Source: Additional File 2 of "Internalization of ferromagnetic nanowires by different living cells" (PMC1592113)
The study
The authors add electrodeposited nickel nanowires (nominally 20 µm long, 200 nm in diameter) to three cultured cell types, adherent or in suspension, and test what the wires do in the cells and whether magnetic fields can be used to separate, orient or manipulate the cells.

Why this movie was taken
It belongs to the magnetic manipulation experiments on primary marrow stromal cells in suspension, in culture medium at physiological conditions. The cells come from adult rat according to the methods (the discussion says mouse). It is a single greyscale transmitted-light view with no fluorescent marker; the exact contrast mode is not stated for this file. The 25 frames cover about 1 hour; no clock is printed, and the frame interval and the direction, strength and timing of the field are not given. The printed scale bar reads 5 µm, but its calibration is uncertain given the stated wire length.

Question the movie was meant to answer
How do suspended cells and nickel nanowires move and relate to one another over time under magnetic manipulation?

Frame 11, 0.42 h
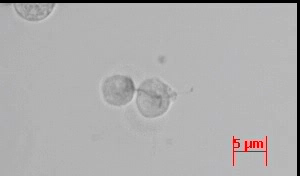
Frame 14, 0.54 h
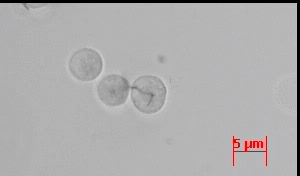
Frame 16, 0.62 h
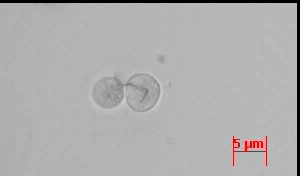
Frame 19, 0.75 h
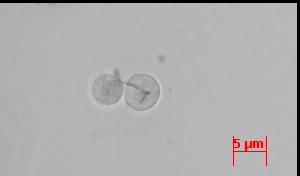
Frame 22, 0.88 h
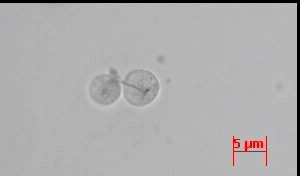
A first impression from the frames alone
Bent dark rod stays near the projected centre of a rolling cell and in focus with its margin. Seen: from 0.42 h the dark line crosses the gap and ends in a bend that stays near the middle of the larger cell's projected disc in most frames. It moves clearly off centre only around 0.92 h, although limb angles and the thread suggest the cell rolls. The rod is often as sharp as the cell margin. Known: the margin of a round cell is sharpest near its equatorial plane. Inference: a rod lying in that plane and projecting near the centre would be inside the cell or in a deep membrane invagination, and a wire lying on the upper or lower surface should defocus or travel to the rim during rolling. This suggests a partly engulfed or impaling wire whose outer part forms the bridge, which the notes left unresolved. Depth of field is unknown, so this is not proof.

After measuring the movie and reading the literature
Bent wire mid-cell: inside or just underneath?
In one linked pair of floating cells, a jointed nickel wire appears near the middle of one cell in most of 15 frames, but a similar wire feature sat off centre in all nine frames before the cells joined, and one flat view cannot show how deep it lies.

Depth cannot be decided from this file: the needed test is a z-stack with a membrane label, and every substitute I ran was weak or hung on one frame.

What is seen, in one linked pair: a dark line spans the gap and ends in a bend over the larger cell in 15 of 15 frames from 11 to 25. It is a chain of at least three limbs, like the angled chains of bare wires in the paper's micrograph, so the bend needs no cellular cause. Its joints lie within half a radius of the centre in 13 and 14 of 15 frames, but both within 0.4 radius in only 9, and frame 21 is displaced as well as frame 23.

What speaks against deep lodging comes first. Before the cells joined, the dark wire-like feature in the same cell was off centre in 9 of 9 frames, at 0.59-0.83 radius. If it is the same wire, fixed in the cell, it was later seen more face-on; identity across frames 10-11 is not proven. The cell hardly turned in most later frames, so staying central says little. The long limb blurs and fades towards the bend in 14 of 15 frames, although the tail matches the margin's sharpness in 9 of 15. Width is a poor focus gauge: a visibly blurred chain in the other movie changed little.

Some evidence favours partial embedding. The limb looks nearly straight from the rim in frames 21 and 23, which would cut 0.23-0.27 radius below a spherical surface if both ends touched it. The margin was pulled to a point before linking. Rigid-body fits put the joints inside, and survive dropping frames 12, 21, 22 or 24, but collapse without frame 23, and joint A is near the surface in several fits. I put partial embedding or deep indentation at 0.55, with deep central lodging only 0.12.

The other movie shows one comparable cell, its wire shifting from margin to mid-disc. The source already calls such wires internalised, cites this file for bridging, draws suspended cells with wires partly outside, and uses a same-focus argument in adherent tumour cells. Wires shared by two macrophages are published. Uptake mechanism and the role of the field are untested. What remains new is a caution, not a phenomenon.

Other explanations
1) Wire on the upper or lower surface or in a shallow groove, seen face-on: 0.35. FOR: off-centre in 9 of 9 pre-link frames; little rotation in most later frames, so staying central has little power; blur towards the bend in 14 of 15; joint A near the surface in several fits; Additional File 1 shows margin-to-mid-disc change. AGAINST: nearly straight long limb from the rim in frames 21 and 23; pointed margin.

2) Deep in the equatorial plane (the finding's preference): 0.12, inside the embedded total. FOR: tail as sharp as the margin in 9 of 15. AGAINST: uneven focus; pre-link position; width is a weak focus gauge, since a visibly blurred outer chain in Additional File 1 only went from sigma 1.06 to 1.07-1.52 px while contrast fell from 18 to 7-8; by the printed bar (35 px = 5 micrometres) the cell is only about 5.4 micrometres wide, so depth of field may approach its half-thickness, and that bar is itself doubtful.

3) Wire moving relative to the cell: about 0.1. FOR: 1-1.6 px residuals, and off-centre before but central after linking (1 of 1 pair). AGAINST: rigid fits are tolerable.

4) Fold or image artefact: below 0.05; the line is continuous with the bridge.

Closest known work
Nearest, opened: PMC1592113 (source). Same: internalised wires claimed for suspended marrow cells, and cell-to-cell bridging claimed for this very file. Left over: joint positions frame by frame and the finding that depth is undecided, which is a caution, not a new phenomenon.
PMC3724483 (opened, passages): silver nanowires in THP-1 cells; long wires partly enclosed, protruding, or shared between two adjacent cells. Differs: cell type, metal, no magnetic field, static images.
PMC9976993 (opened, passages): most cell types internalise magnetic nanowires.
PMC6549298 (opened by keyword, no match; abstract seen): live imaging of macrophages imperfectly engulfing asbestos.
PMC5333412 (abstract only): silicon nanowires enter CHO cells by membrane wrapping.

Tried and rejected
Rim fit by maximum darkness gave undersized circles; replaced by an outer-edge fit. Rigid-body depth reconstruction was set aside as decisive because it hangs on frame 23. Width as a focus test was checked on a defocusing chain and found weak. The automatic dark-feature finder fails in 5 of 15 post-link frames, so it supports the pre-link position only together with the pictures. The limb model fails to resolve the short limb in frames 17-18 and fits the tail poorly in frames 22-23. Seven literature searches returned no depth-resolved study of a magnetic wire shared by two suspended cells. Corrected from my first draft: the pre-link position (by eye, too close to the rim) and the chord depth (0.34 R, now 0.27 R).

